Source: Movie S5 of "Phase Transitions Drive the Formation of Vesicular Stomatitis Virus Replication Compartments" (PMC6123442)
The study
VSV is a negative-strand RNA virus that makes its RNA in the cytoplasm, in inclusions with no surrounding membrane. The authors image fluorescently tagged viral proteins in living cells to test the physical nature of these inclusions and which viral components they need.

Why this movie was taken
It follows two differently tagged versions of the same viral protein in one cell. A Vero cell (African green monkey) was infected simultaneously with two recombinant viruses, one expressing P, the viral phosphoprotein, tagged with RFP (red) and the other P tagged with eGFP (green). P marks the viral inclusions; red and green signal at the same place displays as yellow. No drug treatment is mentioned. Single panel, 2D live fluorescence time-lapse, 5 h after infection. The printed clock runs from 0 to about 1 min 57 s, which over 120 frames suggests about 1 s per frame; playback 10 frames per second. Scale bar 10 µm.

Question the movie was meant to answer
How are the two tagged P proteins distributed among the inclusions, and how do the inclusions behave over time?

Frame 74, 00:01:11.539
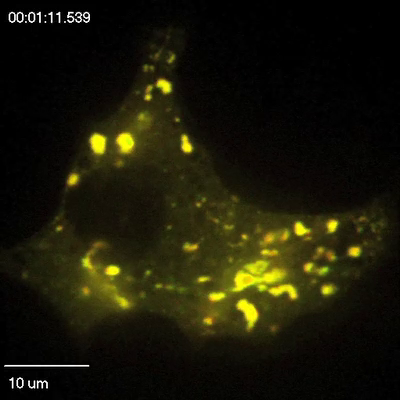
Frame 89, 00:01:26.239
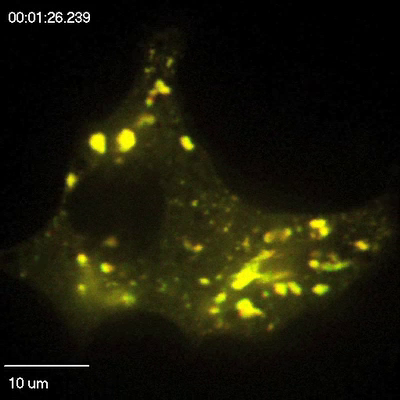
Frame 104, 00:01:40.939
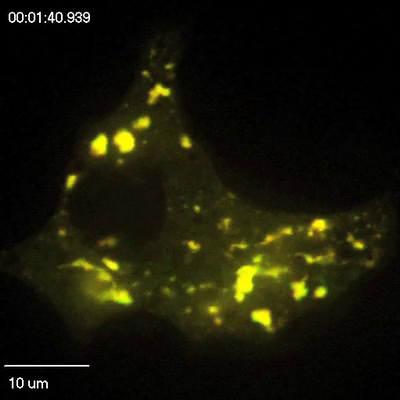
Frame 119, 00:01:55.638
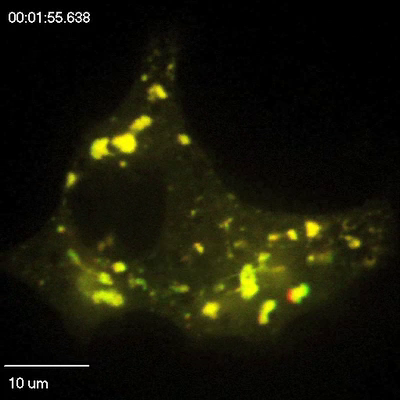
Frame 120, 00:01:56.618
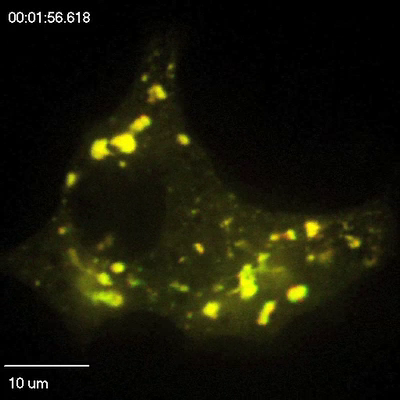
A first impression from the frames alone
One curved path is occupied repeatedly, first by P puncta and later by thin P threads linking two inclusion groups. Frames show: puncta line up along the arc at about 1:04-1:13, a row leads to the large cluster again from about 1:40, and thin threads run along the arc at about 1:52-1:54, shortening within seconds. Inference: this is a lasting track, probably a microtubule bundle, carrying P-rich material between distant inclusions. The threads could be liquid wetting a filament, or trains of nucleocapsid-containing puncta on their way to assembly sites. If so, inclusions could share content by a directed route as well as by local fusion and diffusion. Alternative: puncta and moving threads fall on the same line by chance, or are carried by flow around the nucleus.

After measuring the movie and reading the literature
Viral droplets stretch into threads, then bead up
In one infected cell, viral droplets below the nucleus were twice seen as thin threads, and once a thread resolved into a row of beads, but measurement does not show that they keep re-using one fixed track, and no microtubule was labelled.

What could not be tested comes first: no filament is labelled, no other movie has seconds-scale imaging, and nothing was photoactivated. So a microtubule track, and transfer of content along it, remain untested.

VSV collects its replication proteins in liquid inclusions. In this one cell, a narrow strip of cytoplasm lies between the nucleus and a concave cell edge, with inclusion groups at either end. The first reader saw puncta, then threads, on one arc, and inferred a lasting track.

The raw events are there. At frames 72-74 three beads stand about 12 px (1.4 um) apart; another row is present at 104-115; threads at 116-118 shorten from 37-39 to 25-26 px. Red and green agree.

The order given is wrong. A blob at 62-64 is drawn into a thread at 65-70, which resolves into three beads by 72-73; two come together at 84-85. This is one sequence out of two thread episodes. Intensity in the box fell rather than staying constant, so that beads hold the thread's material is inferred.

Lasting use of one path is not supported. The arc is dense in each window (top 1.8% of 111 optimised controls), but the first window's path is reoccupied no more than usual (35% of controls do as well); the reverse is borderline (9%). The fitted rows differ by up to 15 px at their ends. The largest late bead is an old inclusion that drifted 23 px in 97 frames. In favour of directed movement, kymographs show leftward diagonals over most of the gap at about frames 45-75, though no single object was verified end to end. The strip as a whole shifts leftward in 11 of 11 intervals, so flow may contribute. A track is therefore neither shown nor refuted.

Untreated Movie S1 shows drawn-out bridges. Nocodazole Movie S2 has mostly round, still inclusions, with one exceptional, seemingly contracting cell. This fits microtubule-based pulling, which I infer.

The paper already says that pulling forces elongate inclusions, that they split and round up, and that nocodazole removes this. It uses Movie S5 only for mixing. Its own data show P exchange without microtubules, which weakens the need for a directed route. In rabies, puncta leave inclusions along labelled microtubules (PMC5498545); VSV nucleocapsids mostly hop, with rare runs of about 1 um/s (PMC7326962).

I judge this a finer-time view of known stretching and fission, with one suggestive bead-up sequence left as new.

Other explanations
(a) A lasting microtubule bundle carrying P along one path, about 25%. For: dense alignment in 2 of 2 windows, leftward kymograph diagonals over most of the gap, one direction of the re-use test borderline (9%). Against: row shapes differ, no verified end-to-end object, 35% of controls match in the other direction. No filament label. (b) Passive flow or drift of this strip as sole cause, about 7%; it probably contributes. For: the gap shifts left in 11 of 11 ten-frame intervals (-0.1 to -3.9 px) while the whole frame shifts 1.4 px at most. Against: does not explain threads shortening or beading; the shift may itself be the moving beads. (c) Separate nucleocapsids in a train, or separate droplets passing and overlapping in a 2D plane, about 3%. For: P marks nucleocapsids (PMC7326962); objects are near the resolution limit, and the box intensity is not conserved. Against: a continuous thread is seen for several frames before the beads. (d) Channel lag, motion blur, spliced frames: against, as threads last several frames in both channels and no duplicates were found.

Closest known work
Nearest opened: PMC6123442 (source): elongation, fission and rounding of VSV inclusions; what is left as new is only a seconds-scale thread-to-beads sequence, seen once. PMC5498545 (opened passages): rabies P-mCherry puncta ejected from Negri bodies move along microtubules, with 120 s maximum projections at 1 frame/s, labelled tubulin, and loss in nocodazole; same kind of event, different virus, filament shown; the passages read did not describe threads becoming beads. PMC7326962 (opened passages): VSV P-eGFP nucleocapsids mostly hop between traps, with rare directed runs of about 1 um/s, faster than the slow drift here. PMC2891829 (opened passages): VSV RNA leaves inclusions in a microtubule-dependent manner. Abstract only: PMC9106579 (condensates adhere non-specifically to microtubules), PMC6959270 (TPX2 condensing on microtubules), PMC4490368 (Plateau-Rayleigh break-up on a fibre).

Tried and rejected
A single-arc offset histogram of spots: big inclusions cover very different areas of each bin. The first random-path null put the arc far above controls (none of 1338 jointly as high), but it was unfair because the arc was optimised and the controls were not; replaced by the locally optimised train/test comparison. Automatic tracking also follows peaks inside large inclusions, so only single long tracks are quoted. Integrated intensity did not show conservation from thread to beads and is contaminated by neighbours. Run length does not tell thread from beads: it is 30-42 px at 65-70 but also 35 px at frame 74, so the thread-to-beads step rests on viewing a check and on peak positions. Whole-cell drift was too small. Leftward bias was not tested statistically against flow. First script failed on an import.

